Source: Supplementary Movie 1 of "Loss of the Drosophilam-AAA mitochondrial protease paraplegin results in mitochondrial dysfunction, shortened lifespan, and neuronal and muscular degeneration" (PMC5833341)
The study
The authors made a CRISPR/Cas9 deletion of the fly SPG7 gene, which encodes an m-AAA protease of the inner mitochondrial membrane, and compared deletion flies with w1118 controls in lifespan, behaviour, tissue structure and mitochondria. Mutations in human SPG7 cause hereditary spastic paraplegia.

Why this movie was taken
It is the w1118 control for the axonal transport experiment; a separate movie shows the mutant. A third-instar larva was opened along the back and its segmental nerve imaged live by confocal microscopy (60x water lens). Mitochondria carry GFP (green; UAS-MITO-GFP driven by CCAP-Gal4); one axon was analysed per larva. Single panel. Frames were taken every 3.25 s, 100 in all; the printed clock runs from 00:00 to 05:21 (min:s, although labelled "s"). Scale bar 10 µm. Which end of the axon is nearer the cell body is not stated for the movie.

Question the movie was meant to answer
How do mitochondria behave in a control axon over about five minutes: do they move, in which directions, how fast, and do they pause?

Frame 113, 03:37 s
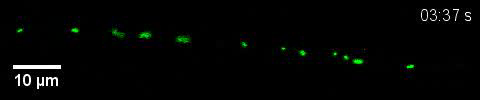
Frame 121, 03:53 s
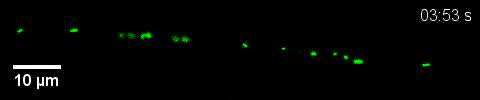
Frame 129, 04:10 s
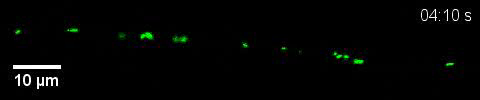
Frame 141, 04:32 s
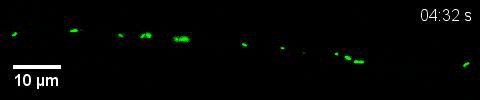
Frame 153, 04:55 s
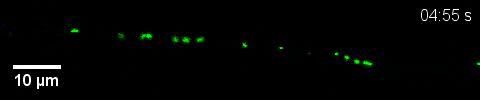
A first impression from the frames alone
Mitochondrial count rises by one: a parked mitochondrion shows a reversible gap, then two half-length bodies, before the traveller reaches it. Seen: the mitochondrion looks like one continuous 2 µm body for most of almost four minutes. It shows two lobes with a clear gap near frame 123, closes up by 128-129, is notched at 133, looks single at 137 and lobed at 141. After the traveller slides over it, three compact bodies lie beyond the second small mitochondrion. Count: three parked bodies plus the leading traveller make four, and four are visible after the farthest traveller separates. That one leaves and the brighter body arrives, so four are expected, but five are visible at the end. This sharpens the last note: the traveller plus two lobes does balance, but only if the lobes are two organelles, so the extra body arises here or was hidden from the start. Established knowledge: in neurons the inner compartment can constrict reversibly, sometimes before outer-membrane division, and a matrix reporter would show that as a gap that opens and closes. Inference: reversible matrix constriction followed by division, with one product probably set moving. Two abutting mitochondria remain possible.

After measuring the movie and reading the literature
Parked axonal mitochondrion gaps, closes, later comes apart
In one control fly axon, one parked mitochondrion-sized body opened a gap in its middle for about ten seconds, closed it, and came apart after a passing mitochondrion reached it; this may be ordinary division, but two touching mitochondria cannot be excluded.

What would settle this finding, a matrix-exchange test, an outer-membrane marker or a z-stack, cannot be had from the movie. What can be checked is the picture, and it holds, for one body in one axon.

A parked body about 1.8 µm long looks single in every clear image until about 3:54. For three successive raw images (about 10 s) a gap divides it, the middle falling to 35-44% of the flanks against 89-100% otherwise, while the whole lengthens by about 0.45 µm. It closes, notches briefly, and is single again when a traveller reaches it. Lasting separation follows contact, so the reader's order needs correcting.

Focus alone or compression does not explain it: re-blurring the gap images leaves the gap, gap depth does not follow focus, and the authors' Fig. 7a kymograph of what I match as this axon carries a notch at that place and time.

In a saturated display the signals are rough guides: two units parked and one arriving, then one parked and a longer mover that splits into two. So the extra body comes from the parked body or pair. Which unit stayed is not shown. The traveller may have passed over and left with the far half, or stopped while the pair moved on; width, area and signal do not tell them apart.

I put ordinary division at about 50% and two touching mitochondria at about 42%. For division: no earlier gap in clear images, and a published rate in this nerve of 0.05 fusion or fission events per stationary mitochondrion per minute (PMC4705540), which predicts about three in this movie. For two bodies: the halves are the size of single units, they moved apart rather than pinching, and 3 of 10 surveyed parked positions in this axon flicker between one and two lobes.

In the mutant movie, 0 of 4 surveyed parked bodies shows a clean gap that closes, though parked bodies there do shed pieces. No claim about genotype or frequency follows.

Reversible matrix constriction before division is known in rat neurons (PMC5472732), mostly in long mitochondria. What is left as new is at most one example of a gap that closes before separation in a fly axon. The source paper plots the event without discussing it in the passages read. A real but small observation, of a known kind if it is division.

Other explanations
(1) Two abutting or partly overlapping mitochondria from the start, about 42%. For: size and signal equal two single units; lobes move apart and rejoin; other parked positions flicker between one and two lobes; Fig. 7a has a parked doublet elsewhere in this axon. Against: no gap in clear images before 123; this excludes a permanent gap this wide, not tight abutment. 
(2) Identity swap at contact: the traveller stopped and the whole parked pair was moved on, coming apart at 163. Not excluded; it can combine with either reading. Signal, area and width do not separate it: mover 2.5-2.7 px wide, traveller 2.1-2.7, parked remainder 2.7-3.0, parked whole 2.3-3.0. Mildly against: at 148-150 the traveller appears to lie over the parked body, and the parked remainder sits at 354-360, near the near-lobe position. 
(3) Focus alone, about 4%. Against: re-blurring the gap images beyond the widest width seen leaves a dip of 0.55-0.66; dip and width uncorrelated (rho 0.15, p 0.34, n 46). For: the axon was recovering from a blurred spell and the x=183 body opened about 9 s earlier, still out of focus. A tilt of two overlapping bodies belongs to rival 1. 
(4) Compression or repeats, about 1%: three raw images, and a notch in Fig. 7a. 
(5) Extra body from outside, about 1-3%: three units in, three out.

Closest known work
PMC4705540 (opened), nearest: Drosophila third-instar segmental nerve, mito-GFP; stationary mitochondria undergo fusion, fission and combined fusion-fission with moving ones, checked by photobleaching recovery. Same: tissue, reporter type, kind of event. Left over here: a gap that closes before the separation, not described in the passages read. 
PMC5472732 (opened): spontaneous, reversible matrix constriction before division in rat cortical neurons; 10-min probability 7.4-10.5% in shorter mitochondria (class boundary 5 µm). Same: matrix gap that opens and closes before division. Differs: species, mostly long mitochondria, beads-on-a-string, outer membrane labelled. 
PMC3359327 (abstract only): fission followed by fusion as a paired event in HeLa and MEF cells; the gap and closure could be such a pair.

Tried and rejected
Withdrawn from my first version: 'one half stayed' as shown (an identity swap is not excluded), and 'repeats 1 of 1' for the closing gap (it is 0 of 1). Tried: focus correlation and re-blurring (focus alone cannot erase the gap); perpendicular width to identify the units after contact (uninformative); survey of 10 parked positions in Movie 1 and 4 in Movie 2 (flickering doublets in 3 of 10, which favours rival 1). The survey uses fixed windows, so travellers and neighbours contaminate some dips; x=145 at frame 123 is one. Early dips at frames 2-32 were discarded because a neighbour lay in the window. Positive control for the dip measure: departing piece in Movie 2 (0.07) and the x=183 doublet (about 0.3).

